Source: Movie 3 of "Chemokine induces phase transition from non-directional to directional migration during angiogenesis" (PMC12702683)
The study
The authors film living, anaesthetised zebrafish larvae to see how tip cells, the leading endothelial cells of new vessel sprouts, travel through the hindbrain towards other vessels, and which signals affect this.

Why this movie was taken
To follow calcium in a tip cell sprouting from the primordial hindbrain channel. Larva at 3 days post fertilization, Tg(fli1:Gal4FF);Tg(UAS:GCaMP7a);Tg(kdrl:TagBFP), no mutation or treatment stated. Cyan: TagBFP, endothelial cells. Yellow: GCaMP7a, a calcium sensor driven in endothelial cells, brighter when calcium rises. Single panel, dorsal view, anterior to the top; spinning disc confocal, z-stacks 6 µm apart, volume-rendered. Stacks were taken every 15 s, but the file has about 70 frames for 0 to 7485 s, so use the printed clock. Scale bar 10 µm. No vessel is labelled in the frames.

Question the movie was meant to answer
Does calcium signal in the sprouting tip cell change over time, and if so where and when, and what does the sprout do meanwhile?

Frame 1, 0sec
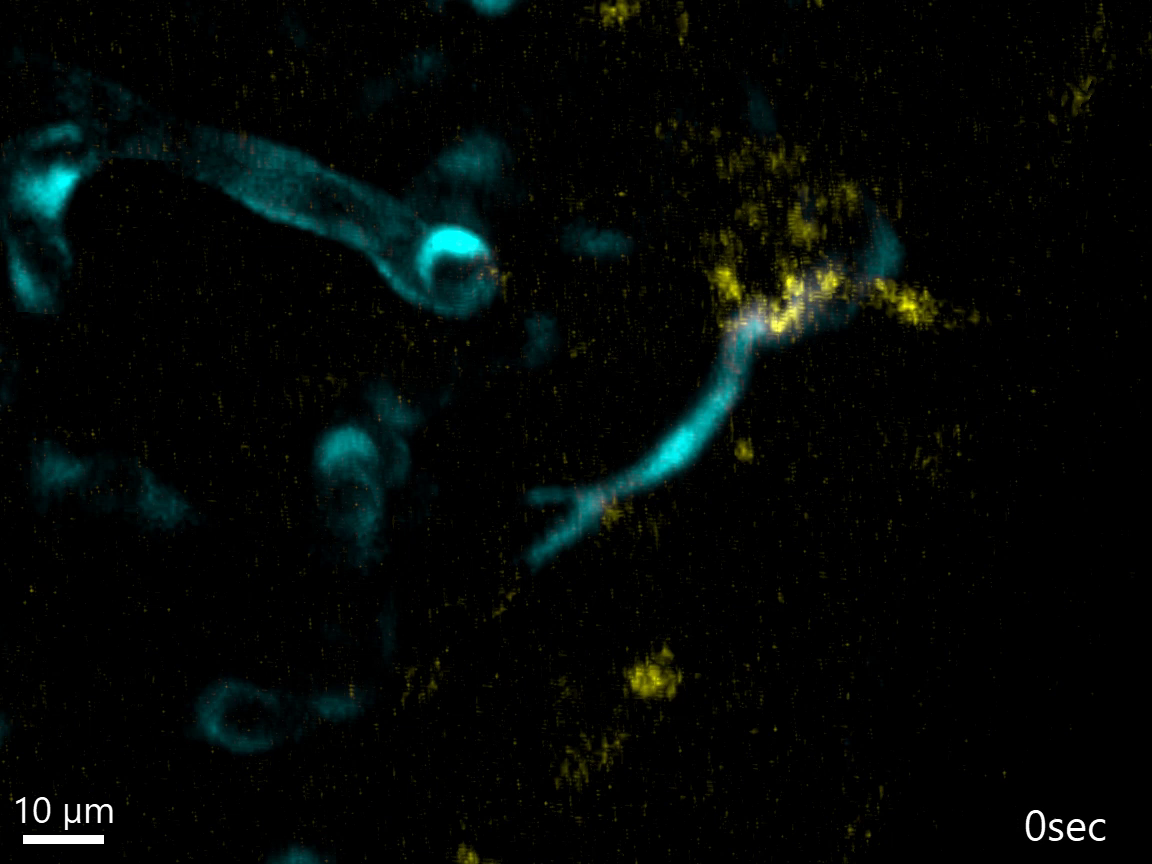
The endothelium of the larval hindbrain is extending its network here: a tip cell leads a sprout out of the primordial hindbrain channel, a vein along the side of the hindbrain, and must find another vessel to join. In other zebrafish sprouts, VEGF receptor signalling through phospholipase C and IP3 releases stored calcium, producing repeated transients in tip cells, and calcium entry through membrane channels can also contribute. The experiment asks whether such signals occur in this cell, and how they relate to its extension, retraction and branching.

At the start the sprout is a slender process about 40 µm long, curving backwards from its base and ending in a fork, so the tip cell is probably exploring two directions at once. TagBFP is strongest in a thicker stretch midway, perhaps around the cell body. The sprout shows no clear lumen, whereas several neighbouring vessels appear as hollow rings and tubes.

GCaMP7a is near background along most of the sprout, so calcium there is low or the sensor is weakly expressed. Brighter patches cluster at the base, but many extend beyond the TagBFP outline; they may be autofluorescence or other cells, and one frame cannot establish a calcium rise.

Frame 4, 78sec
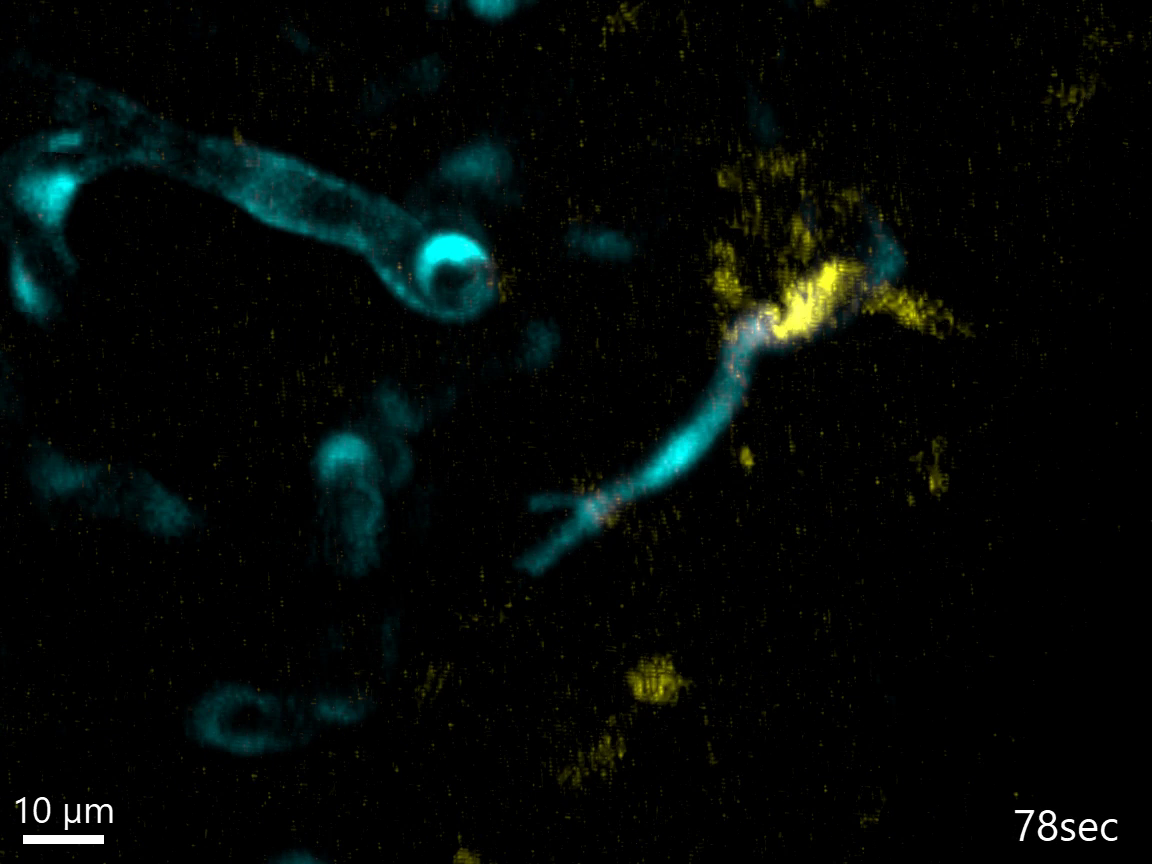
Calcium has risen sharply in the endothelium at the base of the sprout. GCaMP7a there was moderately raised at 0 s, so an earlier rise was probably already fading. It was patchy and low at 26 and 52 s, then by 78 s filled a stretch about 14 µm long that follows the TagBFP outline. A rise within 26 s is far too fast for new sensor synthesis, so it probably reflects store release, membrane entry or both. The patches outside the vessel did not brighten with it, which strengthens the view that they are background, while the base itself does contain responsive endothelium.

The rise stops abruptly near the bend, and the shaft and fork stay dim. The active stretch could be a separate cell behind the tip cell, with a junction at the bend, or a part of the same cell where calcium is kept local by pumps and buffers. Uneven UAS-driven sensor expression could also hide a response further out. The fork keeps its two branches with almost no advance, so no effect on migration is visible yet.

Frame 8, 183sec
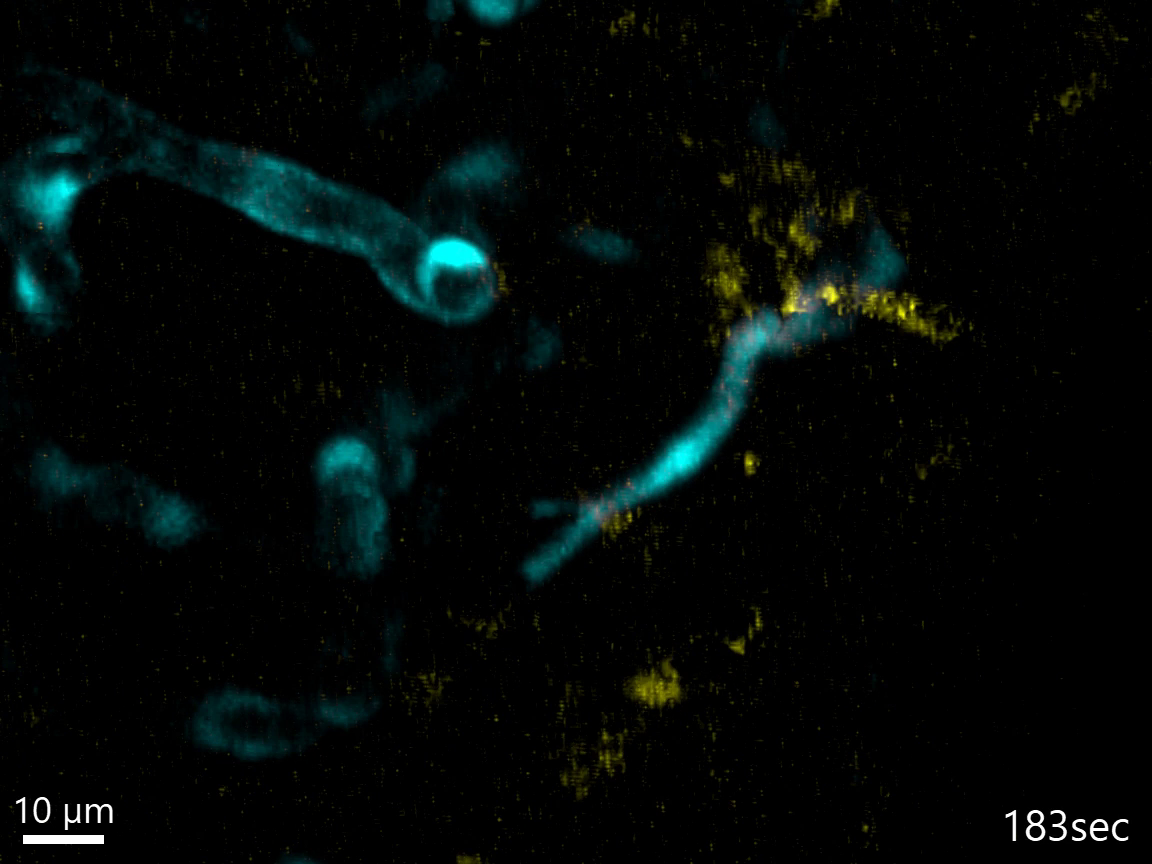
The calcium rise at the sprout's base was brief, and the endothelium there has returned to rest. GCaMP7a filled this stretch at 78 s but had dropped to its earlier patchy level by 104 s and stayed there to 183 s, so the pulse lasted less than about 52 s. Such a fall means calcium was removed faster than it arrived, probably by SERCA pumps refilling the endoplasmic reticulum and by plasma membrane pumps and exchangers. Bleaching is unlikely, because neighbouring patches kept their brightness. The signal left along the base's edge runs past the TagBFP outline, which fits background rather than sustained calcium.

No wave travelled into the shaft or fork at the times sampled, though a pulse shorter than the 26 s between frames could be missed. The tip cell kept both branches with no clear extension or retraction, so this pulse had no visible effect on migration within about 100 s; a slower effect remains possible.

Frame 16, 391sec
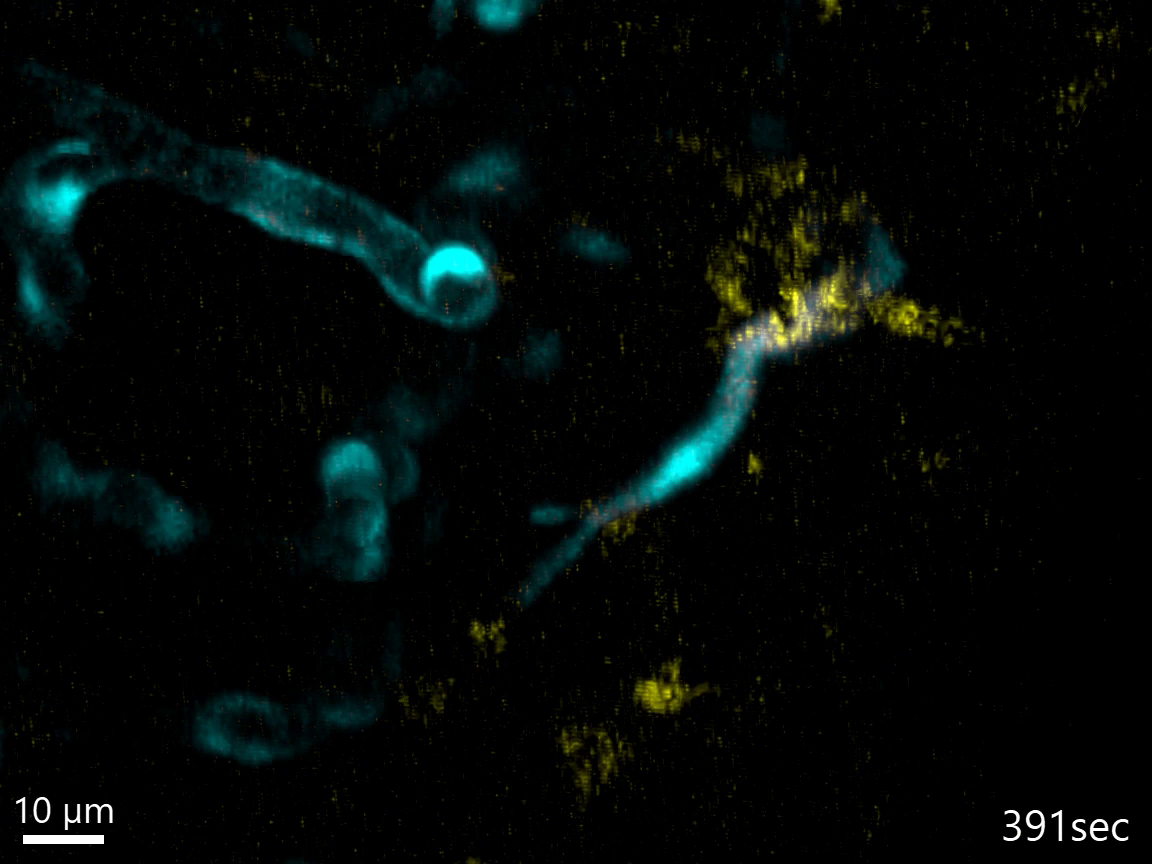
The endothelium at the sprout's base is signalling repeatedly. GCaMP7a there was low at 209 s, rose strongly by 261 s, and by 287 s had mostly cleared, with a small remnant at the bend. It was low again through 339 s, then rose more weakly at 391 s. Such pulses could come from repeated store release and refilling, or from intermittent membrane entry. The weaker signal may be a smaller pulse or one caught while rising or falling, so the spacing is not yet a rhythm.

Each rise again largely stops at the bend, though the shaft just beyond it brightened slightly at 261 s. This favours a lasting boundary over chance, which could be a cell junction, local calcium handling or uneven sensor expression.

The tip cell gives a first, faint sign of its own calcium: at 365 s the shorter branch brightens slightly for one frame, before the weak basal rise at 391 s. If real, it means the front contains working sensor and can signal without a preceding basal pulse.

Meanwhile the tip cell's longer branch thins and reaches roughly 2 µm further, while the shorter branch fills in TagBFP and its neck narrows. The cell is probably sending out a thin protrusion and shifting cytoplasm between branches, but the frames do not show that basal pulses drive this.

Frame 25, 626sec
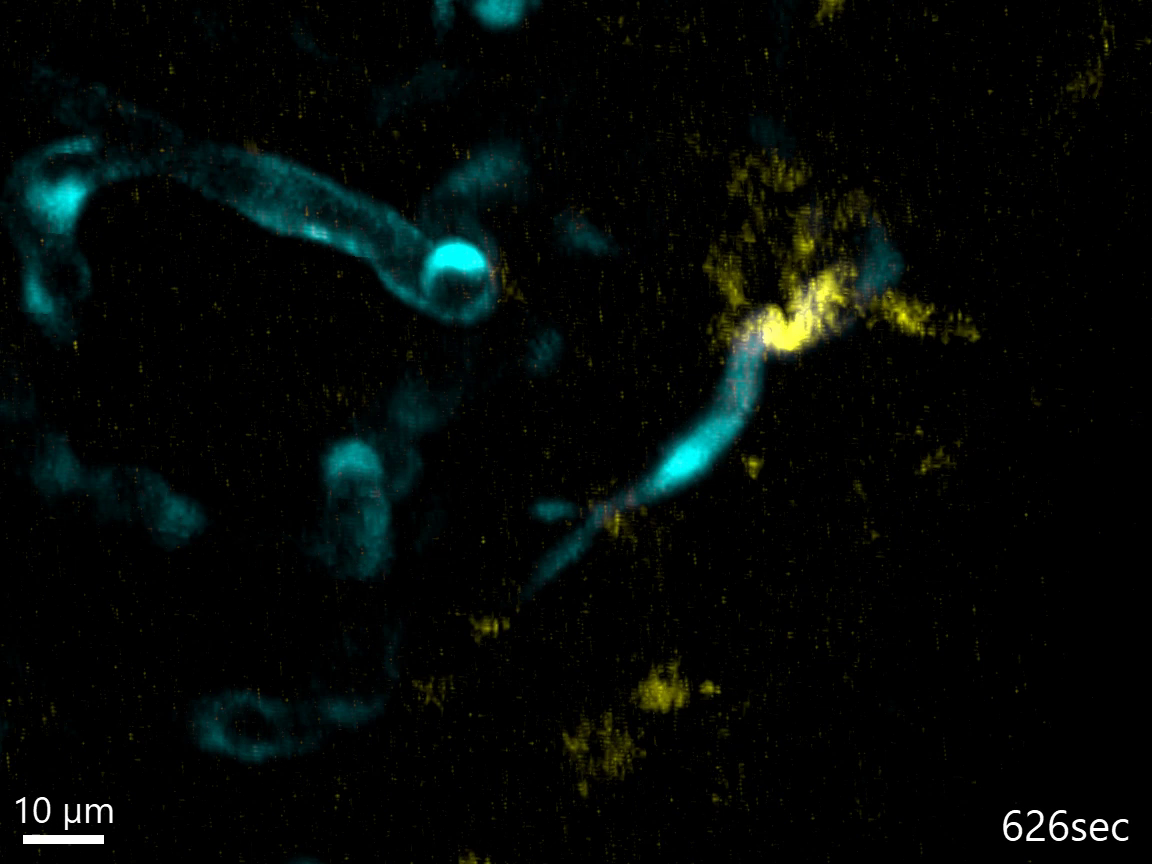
The endothelium at the sprout's base keeps firing calcium pulses, and one now lasts longer. GCaMP7a there fell by 417 s and was low at 470 s, then was high at 496, 522 and 548 s, back near rest at 574 s, and strong again at 626 s. Earlier pulses filled one sampled frame; this one spans at least 52 s, so either release is prolonged or several events merge. Recharging within about 80 s fits repeated store release and refilling, though intermittent membrane entry would look similar. The spacing remains irregular, and the signal is brightest just behind the bend, so that spot may be where pulses start or simply where most sensor lies.

The shorter branch brightens again at 548 s, more clearly than at 365 s, and is dark by 574 s. The tip cell therefore probably has brief local calcium events of its own. This one came while the base had been active for two frames, whereas the earlier one preceded a basal rise, so no fixed order is established.

The longer branch has stopped advancing and its outermost 2 µm fade, while the shorter branch persists, so repeated basal pulses are not accompanied by visible extension here.

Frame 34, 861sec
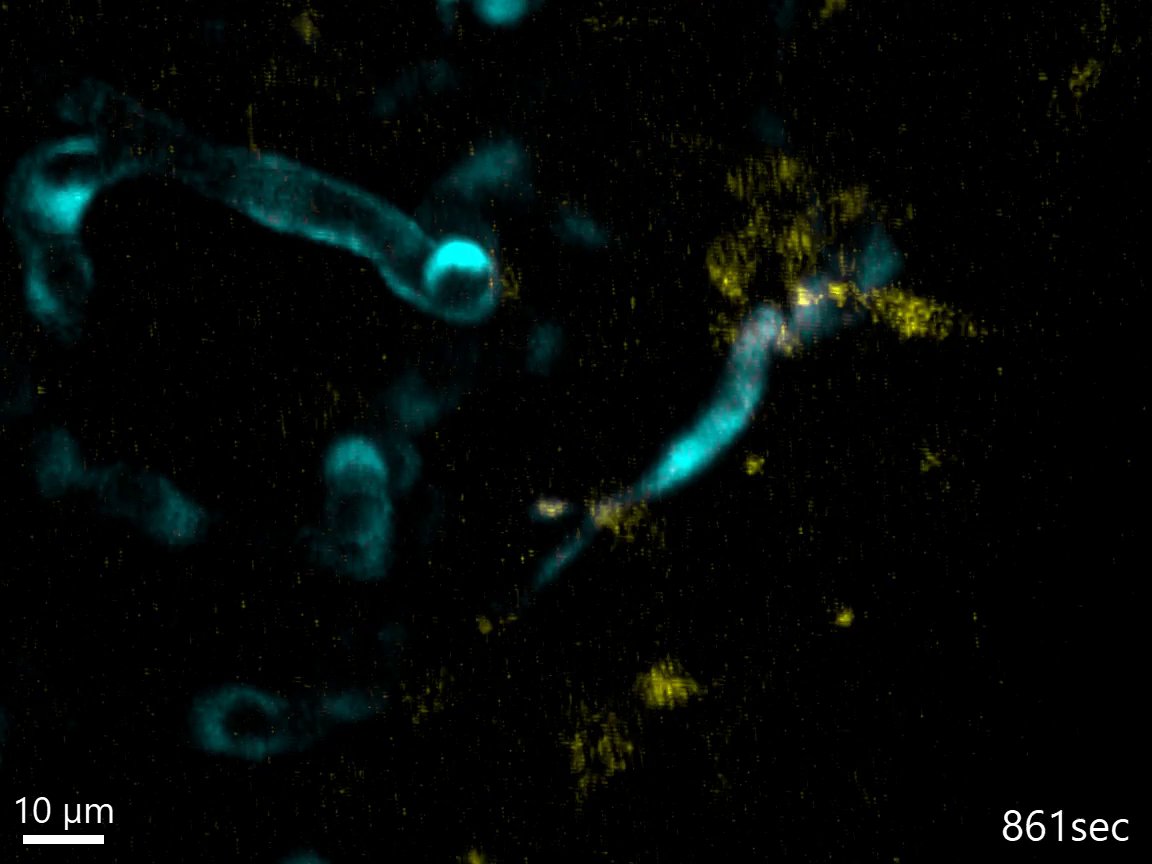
The tip cell now shows clear calcium events, out in its branches. The base was still strongly active at 652 s; by 678 s it had quietened, while GCaMP7a lit the shorter branch strongly, the fork, and the longer branch more weakly. All were back near rest by 704 s. Missing sensor therefore cannot explain the branches' usual silence.

The base fired again at 835 s, and by 861 s it had cleared while the shorter branch brightened. Twice, then, the front lights in the frame after a basal pulse. This suggests coupling between the two regions, through gap junctions, a released messenger or a shared stimulus, but the shaft nearest the bend stays dim, so no travelling wave is seen, and separate sources could coincide. Thin branches have much membrane for their volume, so brief local entry could suffice. In other zebrafish brain sprouts, Piezo1 channels have been reported to produce such local transients and influence whether branches extend or retract.

Both branches persist. The longer one has lost the roughly 2 µm it gained earlier, so its protrusion was temporary, while the shorter branch holds its length.

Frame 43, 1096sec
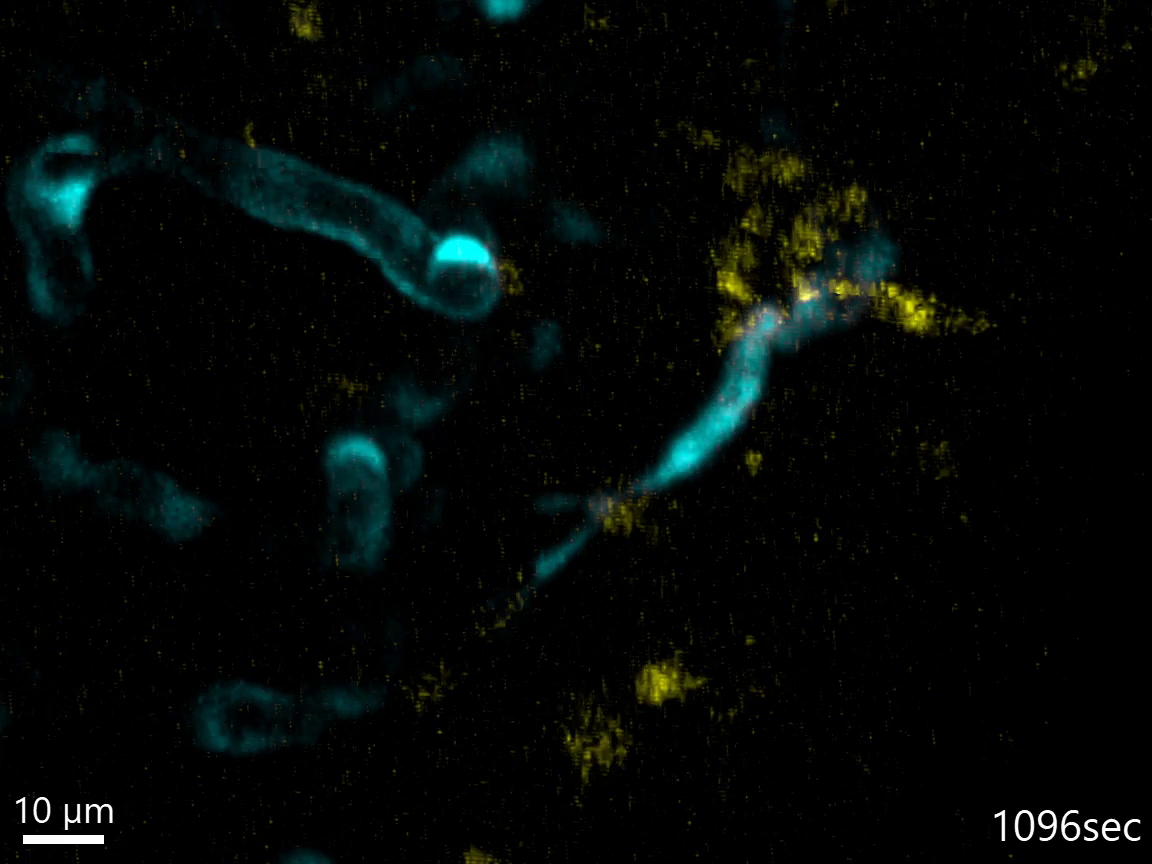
The endothelium at the sprout's base fires one of its largest pulses so far, while the tip cell's branches stay silent. After a quieter spell, with GCaMP7a low there at 887 and 939 s, calcium rose across the base by 991 s. By 1017 s it was far brighter in the stretch just behind the bend, and by 1043 s it was back near rest. A broad, even rise giving way to an intense local peak suggests a strong source there, or two overlapping events in neighbouring cells or compartments; the sampling cannot separate these.

The shorter branch had dimmed in GCaMP7a by 887 s, and neither branch lit up at 1043 or 1096 s. Even this large pulse was not followed by a branch event, so a basal pulse is not sufficient to make the front fire.

The two branches change in opposite ways. The shorter one loses about half its TagBFP by 1096 s, while the longer one fills and regains about 1 µm, with very faint processes appearing a few micrometres beyond its end. The cell is probably moving cytoplasm out of one branch and into the other, and beginning to probe again from the longer one.

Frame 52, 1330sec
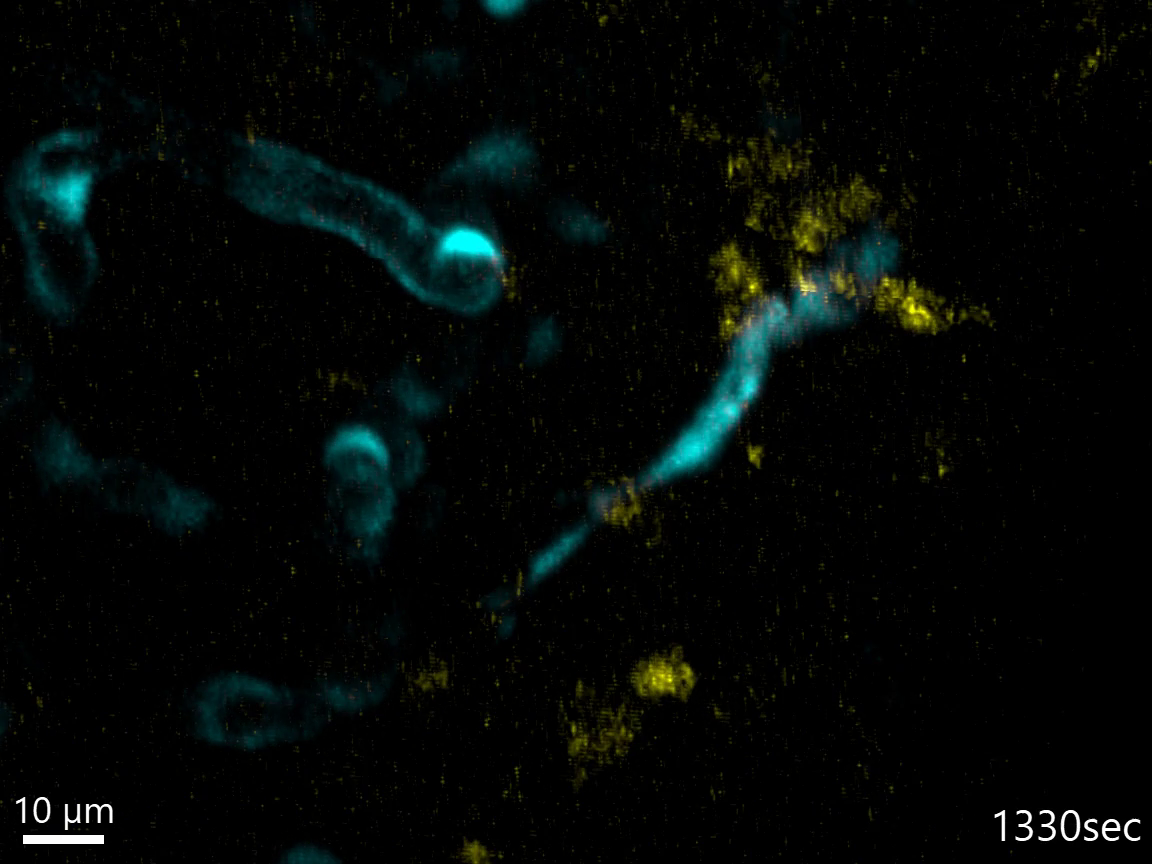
The tip cell withdraws its shorter branch and keeps the longer one, so its two-way exploration is resolving into a single direction. A local calcium event came first: by 1148 s GCaMP7a lit the shorter branch and the fork strongly, and the longer branch weakly, and by 1174 s all were dim. In TagBFP the shorter branch then faded and shortened through 1200–1252 s and was essentially gone by 1330 s. It was already thinning at 1096 s, so this last event cannot have started its decline, though repeated events may have contributed. In other zebrafish brain sprouts, frequent Piezo1-dependent transients have been reported to favour retraction through calpain, which cleaves cytoskeletal and adhesion proteins; that is only a possibility here.

The base brightened modestly near the bend at 1122 s and further back at 1174 s, on either side of the branch event, and stayed low from 1200 s.

The longer branch signals as well: at 1278 s it lights weakly along with the fork, while the base is quiet, and it is nearly dark by 1304 s. So the front can fire without a basal pulse, and a branch that signals need not be lost. Its end now carries two tiny processes that reach about 19 µm from the fork, against about 11 µm for the branch at the start, so the cell is probing outward from its surviving tip.

